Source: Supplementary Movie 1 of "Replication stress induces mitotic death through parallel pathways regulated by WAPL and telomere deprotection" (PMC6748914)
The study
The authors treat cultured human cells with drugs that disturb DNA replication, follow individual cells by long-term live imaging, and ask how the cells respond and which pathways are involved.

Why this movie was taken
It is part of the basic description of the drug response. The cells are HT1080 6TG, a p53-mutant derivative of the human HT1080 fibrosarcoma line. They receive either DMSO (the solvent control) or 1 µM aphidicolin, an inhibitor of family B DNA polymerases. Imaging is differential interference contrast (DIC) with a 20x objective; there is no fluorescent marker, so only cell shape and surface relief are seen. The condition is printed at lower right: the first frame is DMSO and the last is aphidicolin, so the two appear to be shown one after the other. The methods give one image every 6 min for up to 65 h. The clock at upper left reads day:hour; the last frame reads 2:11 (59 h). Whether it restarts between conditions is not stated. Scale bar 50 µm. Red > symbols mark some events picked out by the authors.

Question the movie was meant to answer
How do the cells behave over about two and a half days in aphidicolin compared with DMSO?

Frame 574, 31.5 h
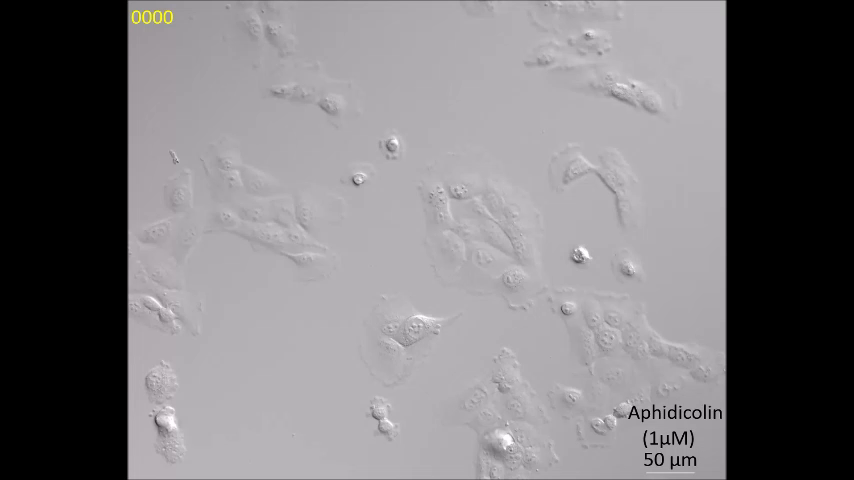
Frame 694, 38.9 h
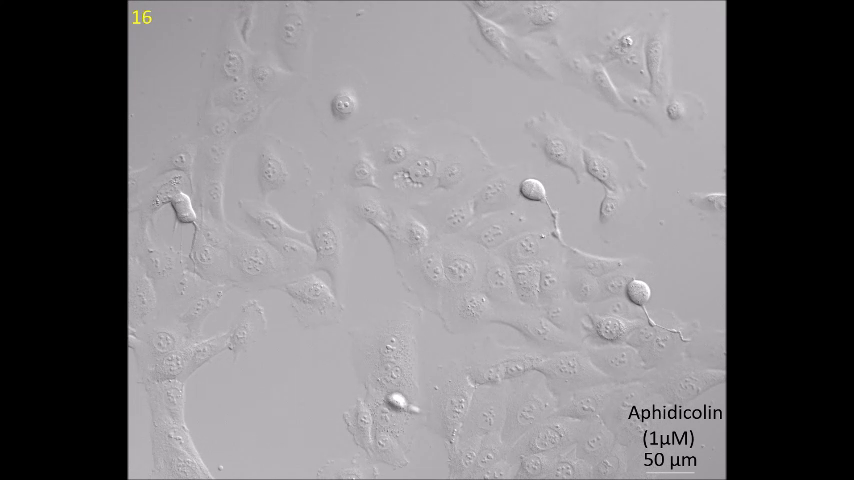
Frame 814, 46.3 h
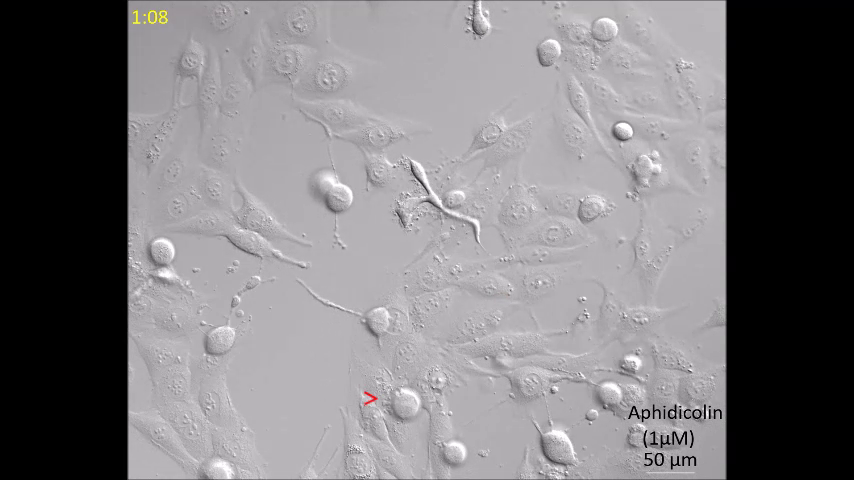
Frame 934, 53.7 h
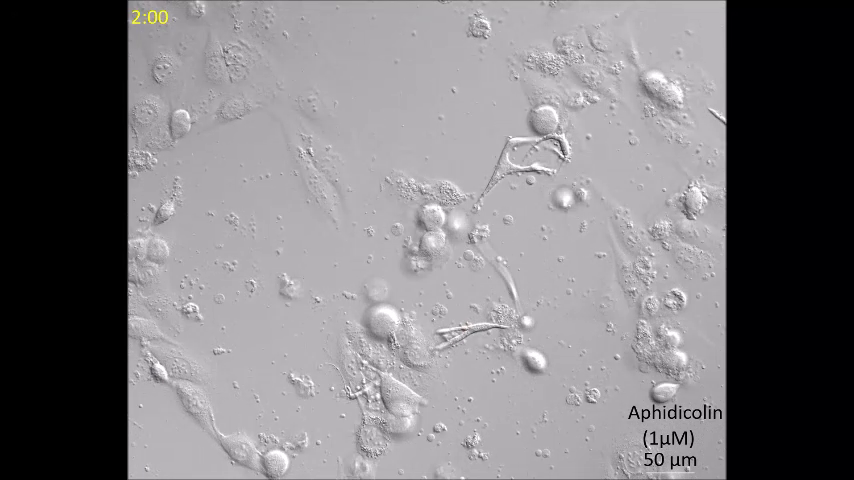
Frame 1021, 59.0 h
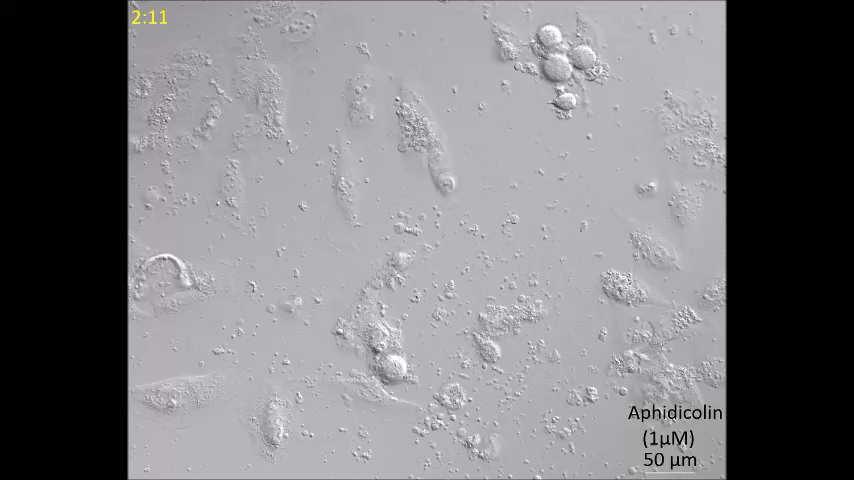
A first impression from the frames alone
A spread cell dies almost without a rounded stage. Frames (as followed in the notes): the cell is flat with a clear nucleus, rounds, and blebs about 16 min later, then forms a ribbon. Marked neighbours stay round 5-6 h before blebbing. Inference: this is a second route to death, such as interphase apoptosis from fork damage, delayed death after an unseen slippage, or exceptionally fast death at mitotic entry. The route matters because counting every rounded death as mitotic would overestimate mitotic death.

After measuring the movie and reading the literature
A flat drugged cell dies within minutes
After about 30.6 hours in aphidicolin, one spread human cancer cell contracted into a ball, blebbed about 16 minutes later and died. This is a fast exception to the usual hours of rounded arrest, and the source paper already plots such exceptions as very short mitotic deaths or as a minority of interphase deaths.

The deciding test cannot be run: movie 1 has no chromatin marker, so the cause of this death is inferred. What is seen is clear. The cell is flat with a sharp nucleus up to frame 801, a smooth ball at 803, rough at 805 and a ribbon by 809. At about 16 min per decoded frame, the smooth stage lasted under about 32 min. One author-marked cell, by contrast, stayed round for about 4.5-6 h.

The same nucleus is followed from 0 h without rounding or division, which argues against slippage during filming.

The event is not unique. At least 5 other cells among 48 aphidicolin candidates bleb straight from the flat state, and none of the 5 shows a smooth ball first. Of 185 DMSO tracks, nearly all are divisions or shape changes, but one may be a sudden death. I therefore do not claim that fast death is specific to the drug, and I give no rate.

In the FUCCI movie one cell closely matches ours. With its neighbour masked out, its geminin peak halves (47.0 to 23.8) and the signal spreads (121 to 248 px) in the frame before blebbing, as in a control mitosis (78.8 to 35.5). A directly blebbing green cell keeps a compact signal through blebbing. Against this, three of about four reporter-positive fast deaths stay compact, and the look-alike's signal rises again as it contracts. Leakage from an apoptotic nucleus could look the same.

For this one cell I favour death at or just after mitotic entry (about 60%), with interphase apoptosis as main rival (about 35%). The first reader listed both, so the interpretation is partly supported: fast routes without long arrest exist, but this cell is not the cleanest interphase example.

The source paper already contains both classes. It shows and counts interphase deaths (Fig. 2a, b, e; Fig. 3e; Fig. 5d). It plots mitotic deaths shorter than about 1 h near 30-35 h (Fig. 1i), and Supplementary Fig. 3b shows S/G2 cells entering mitosis and dying within about 1 h, beside two S/G2 interphase deaths. The worry about overcounting mitotic death is thus largely met by separate scoring, although mitotic entry was judged by eye from morphology. Nearest outside paper opened: hydroxyurea-treated HeLa cells, with apoptosis more frequent in micronucleated cells. What remains is small: whether the shortest deaths follow true envelope breakdown.

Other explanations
1. Interphase (S/G2) apoptosis, about 35%. For: nucleus intact at most about 16 min before the ball; same ribbon end state as the 5 flat deaths; most reporter-positive fast deaths in movie 2 keep a compact reporter (3 of about 4); the paper scores interphase death at this dose. Against: 0 of the 5 flat deaths pass through a smooth ball.
2. Delayed death after unseen slippage or failed division, under 3%. Against: one unbroken nucleus from 0 h; events before filming cannot be excluded.
3. Artefact (floating cell, splice, dropped frame), under 3%. Floating bodies do fool the detector, but here the flat cell itself disappears and fibres stay attached to neighbours; no duplicate frames.
4. Ordinary death unrelated to the drug, not given a separate share because it overlaps rival 1. For: 1 of 185 DMSO tracks may be a sudden death. Against: at least 6 fast deaths among 48 aphidicolin candidates; the two counts are not matched in density or time.

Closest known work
PMC6748914 (opened, source): nearest; same cells, drug and dose; plots both interphase deaths and mitotic deaths within about 1 h. It does not describe this cell. Left as new: only a frame-by-frame description of one cell and one FUCCI look-alike.
PMC2851613 (passages opened): HeLa H2B-GFP in low-dose hydroxyurea; apoptosis identified by chromatin condensation and nuclear fragmentation, more frequent in micronucleated cells. Same: death under replication stress in cells with nuclei. Differs: drug, dose, and many deaths follow abnormal mitosis.
PMC8882187 (queried, a check, no matching passages; abstract opening): CDC7 inhibition and mitotic catastrophe.
PMC3154265, PMC5008013 (abstract openings only).

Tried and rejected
Slippage or division during filming: rejected. Duplicate frames: none. Floating cell: rejected. Uniqueness: rejected. First geminin measurement of the look-alike was contaminated by a neighbour; repeated with a mask. Complete absence in DMSO: not upheld, 1 of 185 tracks is a possible fast death. The relief detector alone cannot classify deaths (it flags mitoses, floating cells and the clock), so candidates were judged by eye. Two extra comparison rows in a check (r11, r41) were poorly centred and not used. No rate of fast deaths was estimated.

